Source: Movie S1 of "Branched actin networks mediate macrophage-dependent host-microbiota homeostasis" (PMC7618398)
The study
The Arp2/3 complex nucleates branched actin filament networks. One of its subunits, ARPC5, has an alternative isoform, ARPC5L. The authors delete Arpc5 in the mouse blood-forming (haematopoietic) lineage and study the effect on immune cells, the intestine and its microbiota.

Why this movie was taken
It is part of the cell-level tests of macrophages. Bone marrow-derived macrophages in culture were given E. coli and imaged live. Left panel: Arpc5+/- (control); right panel: Arpc5-/- (no ARPC5), as labelled. Cyan is GFP-LifeAct, which marks actin filaments; magenta is E. coli. A white arrow is drawn in each panel; its meaning is not stated in the caption. The printed clock runs from 00:00 to 02:55, read here as minutes:seconds (the matching figure gives times in seconds), so about 0.5 s per frame over 349 frames. No scale bar is visible in the frames seen.

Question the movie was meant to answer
How does actin behave in macrophages of each genotype when they meet bacteria, and what happens to the bacteria?

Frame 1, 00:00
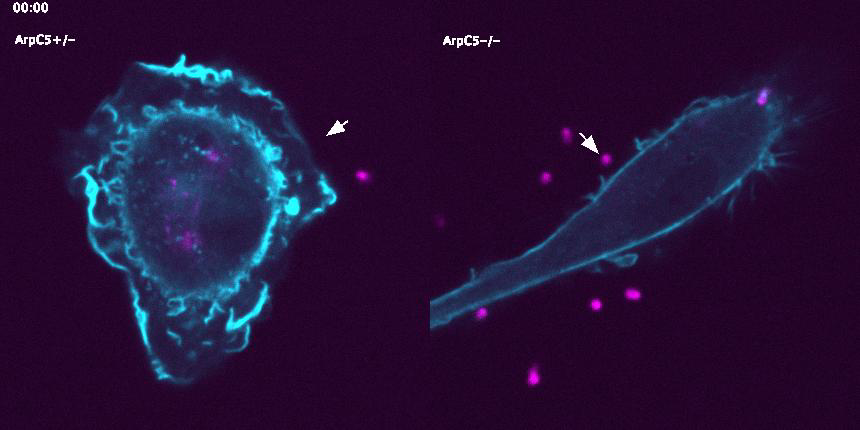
A macrophage engulfs a bacterium by binding it with surface receptors and then driving its membrane around it with polymerising actin. Arp2/3 nucleates new filaments on the sides of existing ones, making the branched networks that push out ruffles and, in other studies, help build phagocytic cups. Without ARPC5, complexes carrying ARPC5L could still branch actin, so the experiment asks how much protrusion and capture they can sustain.

The control macrophage is already ruffling strongly: LifeAct marks thick, curved folds along its outer margin and a dense frill around the cell body, with a broad, actin-poor skirt of cytoplasm between. It has probably eaten before, since blurred, faint E. coli signal lies within the cell body beside small actin puncta; this could be bacteria being broken down or out of focus. One compact bacterium sits just beyond its edge.

The ARPC5-null cell is elongated, with a thin actin cortex, a few small folds and fine, filopodium-like spikes at its broad end, as expected if branched networks are scarce and linear bundles remain. Several bacteria lie nearby. The one at the broad tip carries a compact LifeAct-rich patch at its outer end, brighter than the margin around it, which could be a small partial cup or an overlapping fold; the one near the flank, at the arrow, is not yet touching the cell. So this cell may still gather some actin at a bacterium, but it shows no ring-like cup. A single cell per genotype cannot establish the difference in ruffling.

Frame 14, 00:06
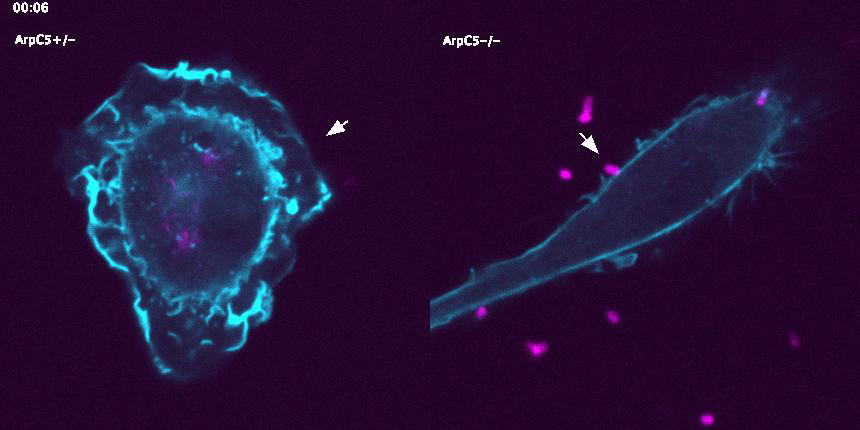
The ARPC5-null macrophage has now caught a bacterium on its flank, showing that first contact needs little actin movement. The bacterium near the arrow drifts out of focus, then it or another appears beside the small surface projections and meets the cortex by about 4 s. It stays there, pivoting with one end against the membrane, which suggests tethering by surface receptors or a projection. LifeAct shows no clear cup around it, but two seconds of contact is too short to call this a failure. The bacteria at the broad tip and along the narrow tail also hold their places while free ones tumble past, so they are probably bound too.

The control macrophage keeps remodelling its folds within seconds, most clearly at the lower margin, where a ruffle thickens, consistent with rapid branched-actin turnover. Its nearby bacterium fades from the focal plane without visible capture. A short actin arc brightens beside a dark vacuole in the cell body, possibly a macropinosome or phagosome.

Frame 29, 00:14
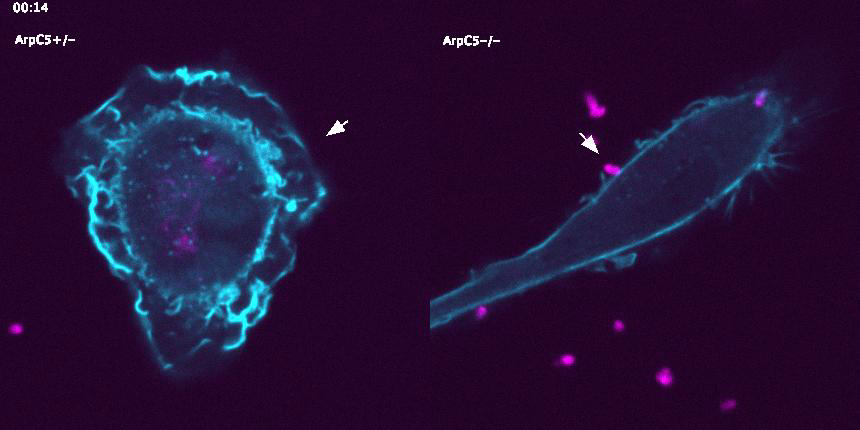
The ARPC5-null macrophage keeps hold of its flank bacterium but has not begun to wrap it. The bacterium, which pivoted earlier, now stays at nearly the same angle with one end on the cortex, so more receptor bonds have probably formed. After about 10 s of contact, LifeAct shows no clear thickening or arms rising around it. A delayed cup remains possible, because phagocytosis in other macrophages often takes tens of seconds to minutes. A second bacterium drifts in beside it, then leaves the focal plane without being held, so proximity alone does not ensure capture.

This cell's folds and spikes barely change over 8 s, whereas the control's ruffles keep reshaping: the lower fold rearranges and stretches of the left margin thin. That fits faster branched-actin turnover in the control. Its actin arc beside the vacuole has shrunk to small puncta, suggesting a brief actin coat that is disassembling, although a focus shift could look similar. No bacterium visibly reaches the control's edge, so its uptake is still untested.

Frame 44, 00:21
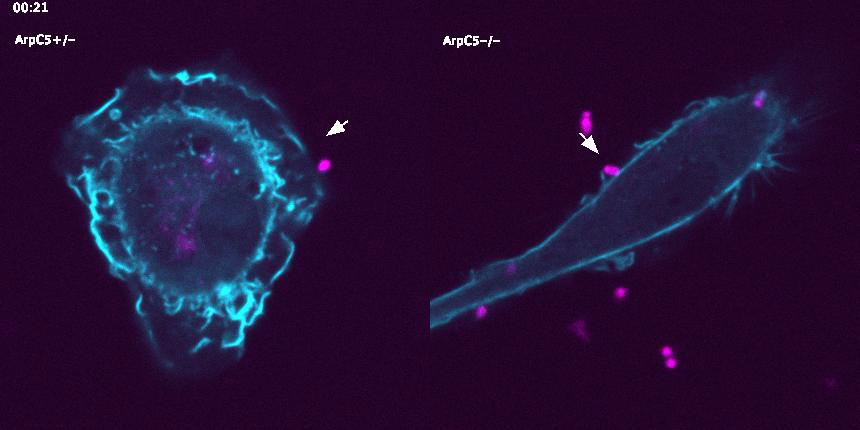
The control macrophage now has its first candidate for capture. A bacterium comes into focus just outside its right margin at about 19 s and lies against or very near the edge by 21 s, close to the arrow. The actin there is only a thin fold, and LifeAct shows no local build-up yet, so this is at most first contact. Elsewhere its ruffles keep curling: a fold at the upper left becomes a small ring, as a ruffle closing into a macropinosome might look, though one optical plane cannot show that it has sealed.

The ARPC5-null macrophage still holds its flank bacterium after about 17 s, at almost the same angle and without a visible cup, so adhesion is lasting without clear progress toward engulfment. A faint bacterium also appears over its narrowing neck at about 16 s and stays there. Its sudden arrival, without visible entry through the cortex, suggests it settled on the cell above or below the focal plane rather than being internalised.

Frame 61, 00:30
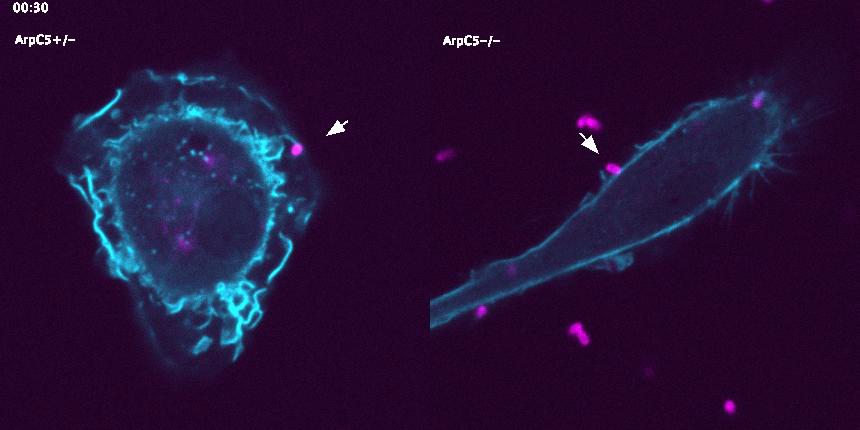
The control macrophage has now caught its bacterium and begun to carry it inward. The bacterium reaches the tip of the thin right-hand fold by about 24 s, then stays there for roughly 4 s while turning, as a cell tethered at one point would. By 30 s it has shifted a short way toward the cell body, and the end of the fold seems to have moved with it. That suggests the fold is bending or retracting with its cargo, although drift over the cell surface is possible. LifeAct still shows no closed cup, so this is capture, not yet engulfment.

The ARPC5-null macrophage has held its flank bacterium for about 26 s with little change in angle and no clear actin build-up, so binding persists while wrapping lags. Another bacterium drifts up to the small ruffle on its opposite side, then leaves the focal plane by 28 s without clear capture.

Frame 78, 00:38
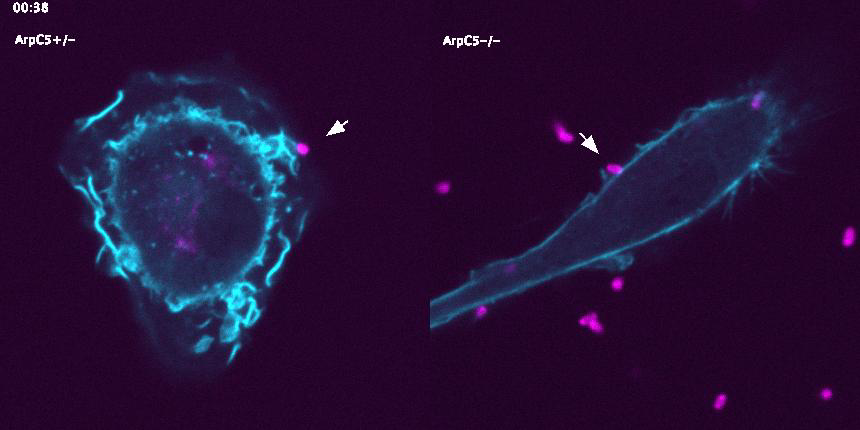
The control macrophage now builds actin at the capture site, the first clear local response to a bacterium in this movie. From about 33 s, LifeAct-rich folds extend from the frill around the cell body toward the held bacterium, and by 38 s they form a bright, branching cluster that reaches it. Receptor signalling probably activates Arp2/3 here, although an existing ruffle could have swept into the site by chance. The bacterium has moved slightly back outward and turned, so the inward transport I suggested at 30 s was not sustained. The actin meets its inner side without closing around it, so this is at most an early cup.

The ARPC5-null macrophage has held its flank bacterium for about 34 s in almost the same position, still without visible actin enrichment. Another bacterium comes into focus near its opposite ruffle at about 33 s and lingers just beyond it, but the ruffle does not extend to it. Binding without a local actin response is becoming the clearest contrast between these two cells.

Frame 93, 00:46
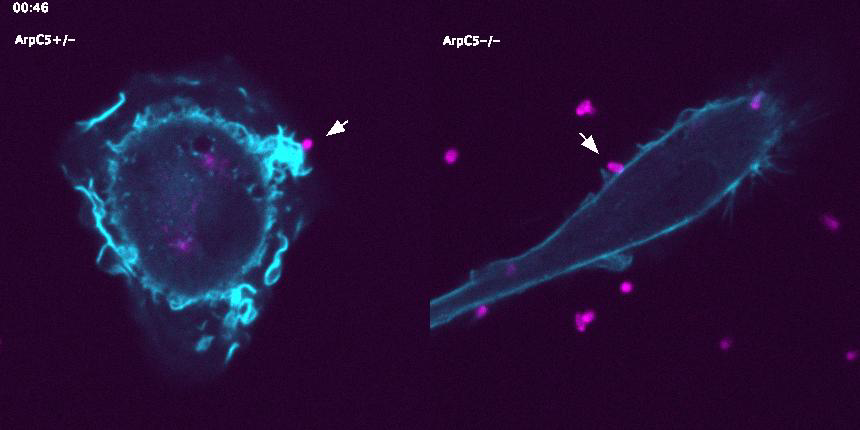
The control macrophage turns its early response into a concentrated burst of actin assembly beneath the bacterium. From about 41 s, the LifeAct-rich branches at the capture site fill in, and by 46 s they form a dense patch with short projections, while most other ruffles gain no comparable signal. This sustained, local growth makes a chance passing ruffle less likely and fits receptor-driven Arp2/3 branching, although converging folds could add to the patch. The bacterium shifts slightly outward with the advancing actin, so the network may be pushing it before membrane can surround it; no closed cup is visible. Nearby, a fold on the same side curls into an elongated loop, possibly a forming macropinosome.

The ARPC5-null macrophage has held its flank bacterium for about 42 s, yet its cortex there stays thin and the neighbouring small projection does not wrap it. The bacterium near its opposite ruffle drifts slightly away, uncaptured.

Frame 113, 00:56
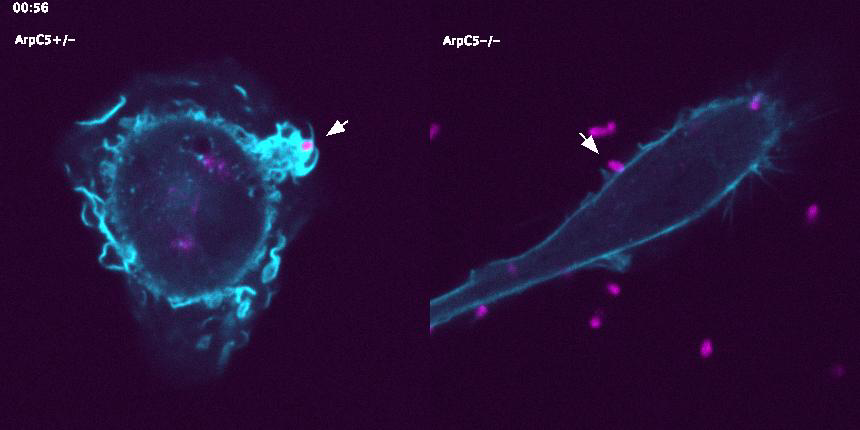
The control macrophage now converts its actin patch into a phagocytic cup by growing two arms around the bacterium. The lower arm, a short prong at 00:46, lengthens from the patch and curves up past the outer side; from about 00:51 a thinner LifeAct-rich arm descends from above. By 00:56 their tips nearly meet outside the bacterium, which lies nested between them and the actin mass. LifeAct on that outer side is still much weaker than on the cell-body side, so enclosure is only beginning there. The bacterium barely moves while the arms advance, so membrane is being driven around it rather than the cargo being pulled in; this weakens my suggestion at 00:46 that the network was pushing it away. Receptors engaging successive parts of its surface probably keep activating Arp2/3 at the advancing arms, and one optical plane cannot show whether the cup has sealed.

The ARPC5-null macrophage has held its flank bacterium for about 52 s, still at the same angle and with no cup or cortical thickening. The control went from first local actin to near-enclosure in about 23 s, so slow timing alone is a less convincing explanation, though the two bacteria may have engaged receptors differently.

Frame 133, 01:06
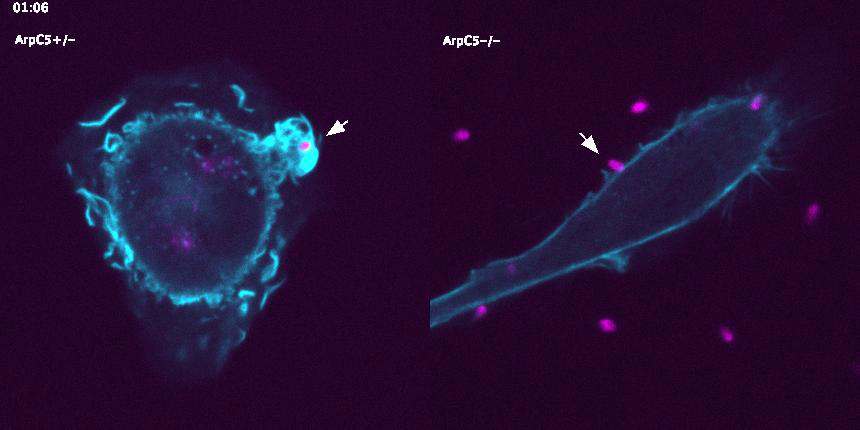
The control macrophage consolidates its cup, packing actin around a bacterium that hardly moves. At 00:56 a gap still separated the outer rim from the mass below the bacterium. By about 01:01 that gap has filled, and LifeAct forms a solid, rounded cap around its lower and outer sides. Toward the cell body, the cluster opens into small actin-lined loops. Assembly is probably concentrating at the cargo while older folds behind it reorganise, though membrane folds overlapping in this plane could also thicken the cap. Actin has not cleared from around the bacterium, as it often does once a phagosome has sealed and matured, and sealing remains unproven. Elsewhere, a fold in the upper-left frill curls into a small ring, while several lower folds shrink, so ordinary ruffle turnover continues.

The ARPC5-null macrophage has held its flank bacterium for about 62 s, with the neighbouring spike still beside it and no cup. Adhesion has neither failed nor progressed.

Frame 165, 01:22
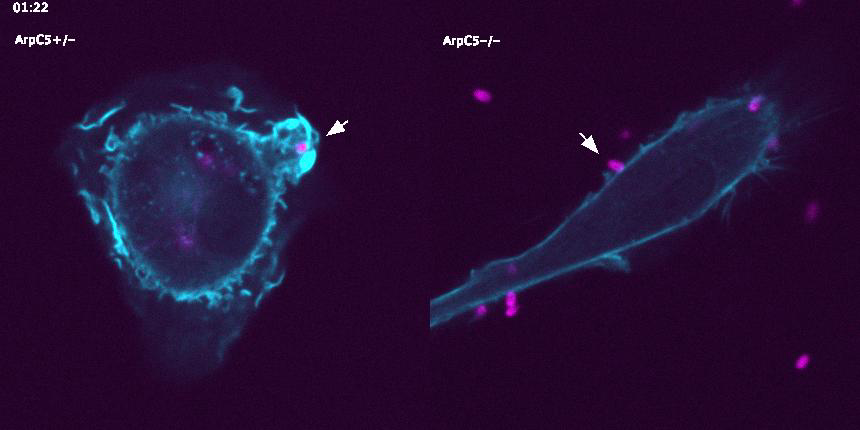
The control macrophage stops adding actin to its cup and redistributes it. LifeAct at the capture site levels off until about 01:12, then starts to fall. On the side facing the cell body it keeps thinning, while the outer crescent strengthens until about 01:15: its upper arm thickens and a second thin fold appears outside it. By 01:22 the bacterium has moved slightly toward the cell body. Filaments at the cup base are probably disassembling while the outer rim persists. In other macrophages this is seen with large beads, whereas small beads are surrounded by actin and seal before base clearing is apparent (PMC4634337), so the cup here may be either open or already closed. A small tilt could also make the actin look uneven. Small dark vacuoles and actin puncta are more evident in the nearby cell body, possibly macropinosomes.

The ARPC5-null macrophage has held its flank bacterium for about 78 s without a cup. The spike beside it is shortening and bending toward the bacterium, but LifeAct there has not risen. A paired bacterium passes this flank and leaves, while another pair meets the narrow tail by 01:22, so new contacts are still possible.

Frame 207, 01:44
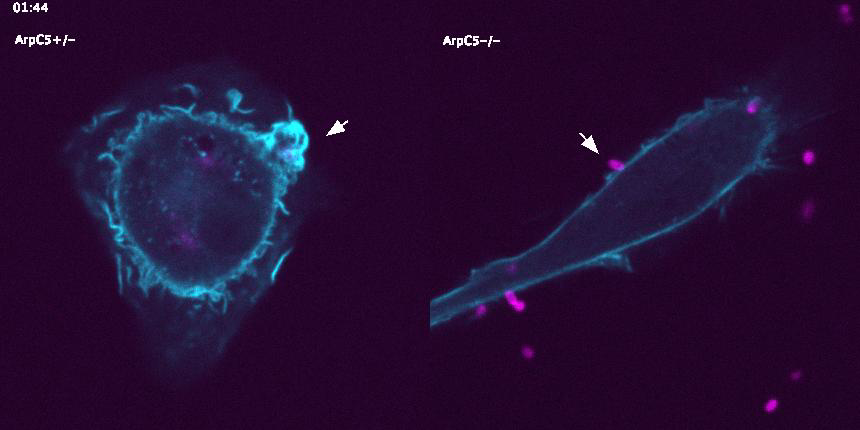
The control macrophage is drawing its bacterium out of the actin cap and inward, about a minute after the first local actin response. Cargo and LifeAct cluster both retreat slowly at first; from about 01:31 to 01:37 the bacterium slides toward the cell body roughly twice as fast as the outer edge of the cap, leaving the cap behind it, while the dense lower patch shrinks. Contraction of the rim, perhaps helped by myosin as in other phagocytes, could squeeze the cargo inward once the base has thinned. Outside the upper rim, the second thin fold closes into a slender, actin-lined pocket. By 01:36 the bacterium's signal drops sharply, and by 01:44 it is a pale trace amid diffuse LifeAct. Digestion is unlikely to act within seconds, so the bacterium has probably moved out of the focal plane; sealing is still unproven.

The ARPC5-null macrophage has held its flank bacterium for about 100 s without a cup, but actin is now gathering beside it. The neighbouring spike folds down from about 01:25 into a knob against the cortex, whose LifeAct rises above that of the flank nearby. This could be a weak response to the bacterium or simply a collapsing projection. The pair on its tail keeps swinging from its attached end, so it is tethered too, while another bacterium touches the opposite side of the tail and leaves. A newcomer lingers from about 01:29 near the fine spikes at the broad end, held by one or perhaps stuck to the dish, as another bacterium away from the cell also stays put.

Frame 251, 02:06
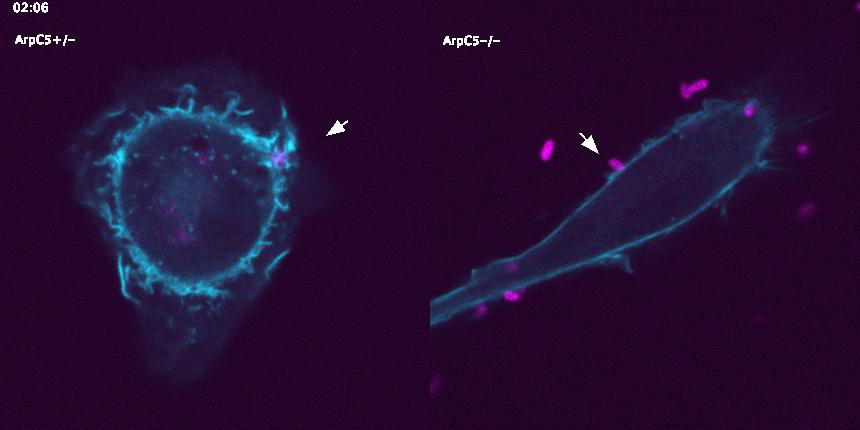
The control macrophage is dismantling its phagocytic cup, about 90 s after actin first gathered there. The LifeAct-rich outer cap shrinks steadily from about 01:51, and by 02:06 only a remnant stays beside the bacterium, which now lies in line with the frill of the cell body. In other macrophages such dismantling occurs during or just after sealing (PMC4634337), so closure may be near or past, though it is still unproven here. The E. coli signal becomes clearer again as the cap fades, supporting my view that its earlier dimming was not digestion. A short actin streak on the cup's inner side appears around 01:51 and fades, and another forms there by about 02:03, while nearby puncta brighten and dim, possibly actin on small endocytic vesicles.

The ARPC5-null macrophage has held its flank bacterium for about 122 s. The knob left by the folded spike has condensed into a compact LifeAct-rich patch at the cortex beside and partly beneath the bacterium, about one and a half times as bright as the nearby flank. Actin can therefore accumulate near a contact in this cell, but it sends no arms around the bacterium. On its tail, the tethered pair swings in by 01:47, then just one bacterium remains visible along the cortex; its partner has detached or left focus.

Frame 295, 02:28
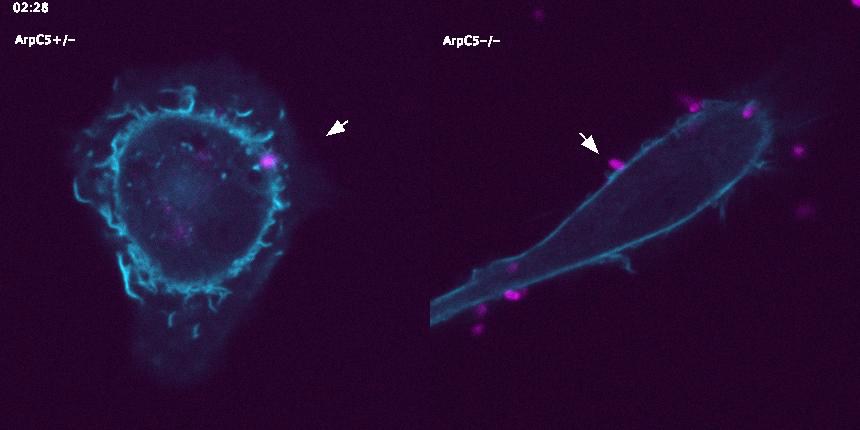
The control macrophage has stripped most of the actin from its captured bacterium and brought it to the inner edge of the cell-body frill, nearly two minutes after the first local actin response. The last of the outer cap fades in place by about 02:15; the hooked fold that stays bright nearby is the end of the frill itself. On the bacterium's inner flank, the short actin streak condenses by about 02:10 into a bright focus that persists next to a small dark vacuole, perhaps a site of local endocytic traffic. By 02:28 little other LifeAct surrounds the bacterium as it creeps inward. Together, inward movement and actin loss favour a phagosome that has closed or nearly closed, though membrane continuity cannot be seen. The E. coli signal becomes brighter and more compact, probably through a return to focus.

The ARPC5-null macrophage has held its flank bacterium for about 144 s without a cup. The LifeAct-rich patch beside it persists while the rest of the flank cortex dims, so the local difference is maintained, yet no membrane rises around the cargo. Another bacterial pair meets its upper broad end by 02:13 and stays attached, without clear actin enrichment. The tail pair is visible again, so the missing partner at 02:06 had probably left focus, not detached.

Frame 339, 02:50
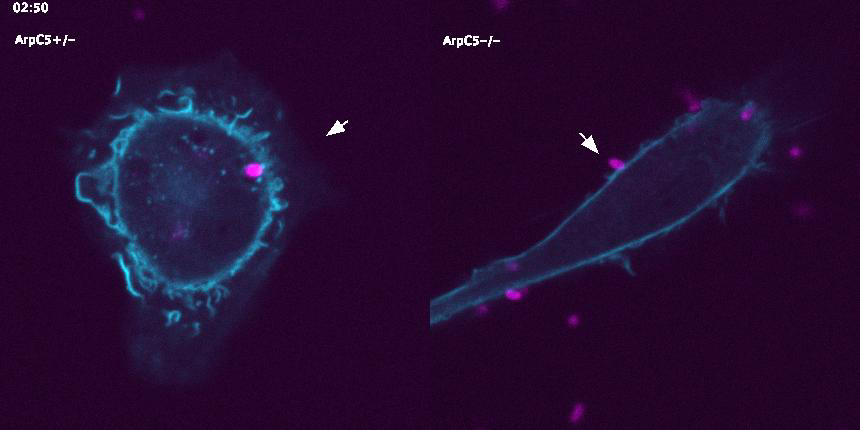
The control macrophage has now taken its bacterium through the actin frill and into the cell body, a little over two minutes after actin first gathered around it. The bacterium creeps inward steadily. From about 02:38 to 02:47 a LifeAct crescent hugs the side facing the frill, while the inner side is almost bare; the crescent then breaks into a few puncta by 02:50. In other macrophages, actin lingers last at the place where the phagosome pinches off (PMC4634337), so the crescent could mark that site. The dark vacuole beside the bacterium is no longer distinct, which may mean the two have fused or merely overlap. This is the strongest evidence so far for a closed phagosome, though a bacterium in a deep surface fold cannot be fully excluded. Elsewhere, a fold on the opposite side bows out into a loop joined to the frill, and some small peripheral folds return, so ruffling partly recovers.

The ARPC5-null macrophage has held its flank bacterium for about 166 s without a cup, with the LifeAct-rich patch still beside it. A free bacterium lingers beside its tail, then leaves by 02:46. In these two cells, attachment occurs in both, but only the control shows actin-driven uptake.

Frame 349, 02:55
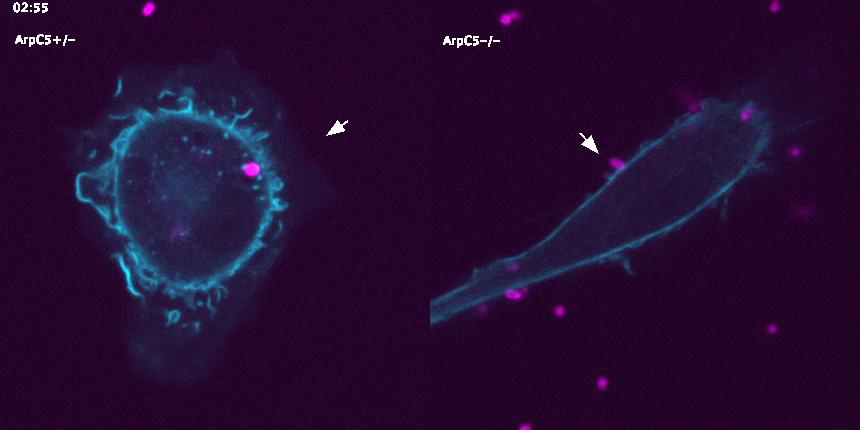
The control macrophage keeps its bacterium inside the cell body, where it creeps slightly farther from the frill over the last 5 s. LifeAct shows no renewed coat around it, only small puncta nearby, so the branched network that built the cup is not needed to hold the cargo there. This supports a closed phagosome without proving it. The frill and its looped fold hardly change.

The ARPC5-null macrophage ends with its flank bacterium still outside the cortex after about 171 s of contact, with no cup. The compact LifeAct-rich patch at its side is still about one and a half times as bright as the flank nearby. The tail pair shifts but stays attached, while free bacteria pass without being caught.

Adhesion therefore persists in the null cell, and some actin can gather at the contact, but it never spreads into arms as the control's did. Probably its remaining ARPC5L-containing complexes are too few, or not active enough at contact sites, to build a cup, although weaker receptor signalling could look the same, and the patch may be no more than a collapsed spike. Slower uptake beyond this recording remains possible, and one cell per genotype cannot establish how general the defect is.

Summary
Macrophages take up bacteria by coupling surface adhesion to Arp2/3-driven actin assembly, which pushes membrane around the cargo, and then by removing that actin. The control macrophage caught a bacterium on a thin peripheral fold by about 00:24. LifeAct-rich folds reached it from 00:33 to 00:38, became a dense patch by 00:46 and sent out two arms that nearly met around it by 00:56. The outer cap was solid at about 01:01, while actin on the inner side was already thinning. From about 01:31 the bacterium slid inward faster than the cap, which had mostly gone by 02:06. A last actin crescent on the side facing the frill broke up by 02:50, with the bacterium in the cell body, probably in a closed phagosome.

The ARPC5-null macrophage bound a bacterium on its flank by about 00:04 and held it until 02:55. No cup formed, although other bacteria also attached. A neighbouring spike folded down from about 01:25 and left a compact LifeAct-rich patch beside the bacterium, about one and a half times as bright as the nearby cortex. Actin could thus gather locally but was not built into arms.

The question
The movie answers partly. In these two cells the contrast is clear: the control bacterium moves from the edge (00:30) into an actin cup (00:56), to the frill as actin is lost (02:06), and into the cell body (02:55). The null cell's flank bacterium stays outside at all these times. The null defect therefore appears after attachment, at the extension of actin into a cup, more than in a complete lack of local actin. A wider-field movie from the same study agrees: control cells gathered about eight times more bright E. coli signal per cell area than four null cells, which still gained a few spots. Uptake in null cells may therefore be reduced without being abolished.

One cell per genotype here cannot show how general the cup defect is, and about three minutes cannot exclude slow uptake. A single plane proves neither phagosome closure nor the position of bacteria overlying the null cell. Nor does the movie separate altered branching from weaker receptor signalling, or show bacterial killing.

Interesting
1. The control's cup actin seemed to grow outward from the cell-body frill, about 10 s after firm contact at a distant fold. Signalling may recruit a nearby actin-rich region. Moderate confidence in the sequence, low in the cause, since ruffles already move there. Test with many timed contacts, volumetric imaging, and receptor-signalling and Arp2/3 reporters.

2. The control's peripheral ruffles dwindled: a little over a third of the loss came before the cup began to grow, most of the rest while it grew and persisted, and a small recovery followed its dismantling. The cup may compete for actin or Arp2/3, on top of an earlier change in cell state. High confidence in the decline in this plane, moderate in the recovery, low in the cause; LifeAct in the cell interior fell by only about a fifth, so bleaching explains little, but light stress or focus could contribute. Compare cells without bacteria, at lower light, in full volumes.

3. The null cell's broad-tip bacterium kept a LifeAct-rich patch at its outer end throughout and moved slowly rearward, by more than its own length, as that end appeared to retract. It may ride on cortical flow or a retracting fold, or sit in a partial cup or phagosome formed before filming. High confidence in the patch and movement, low in the cause. Test with outside-only bacterial staining, cortical flow tracking and myosin inhibition.

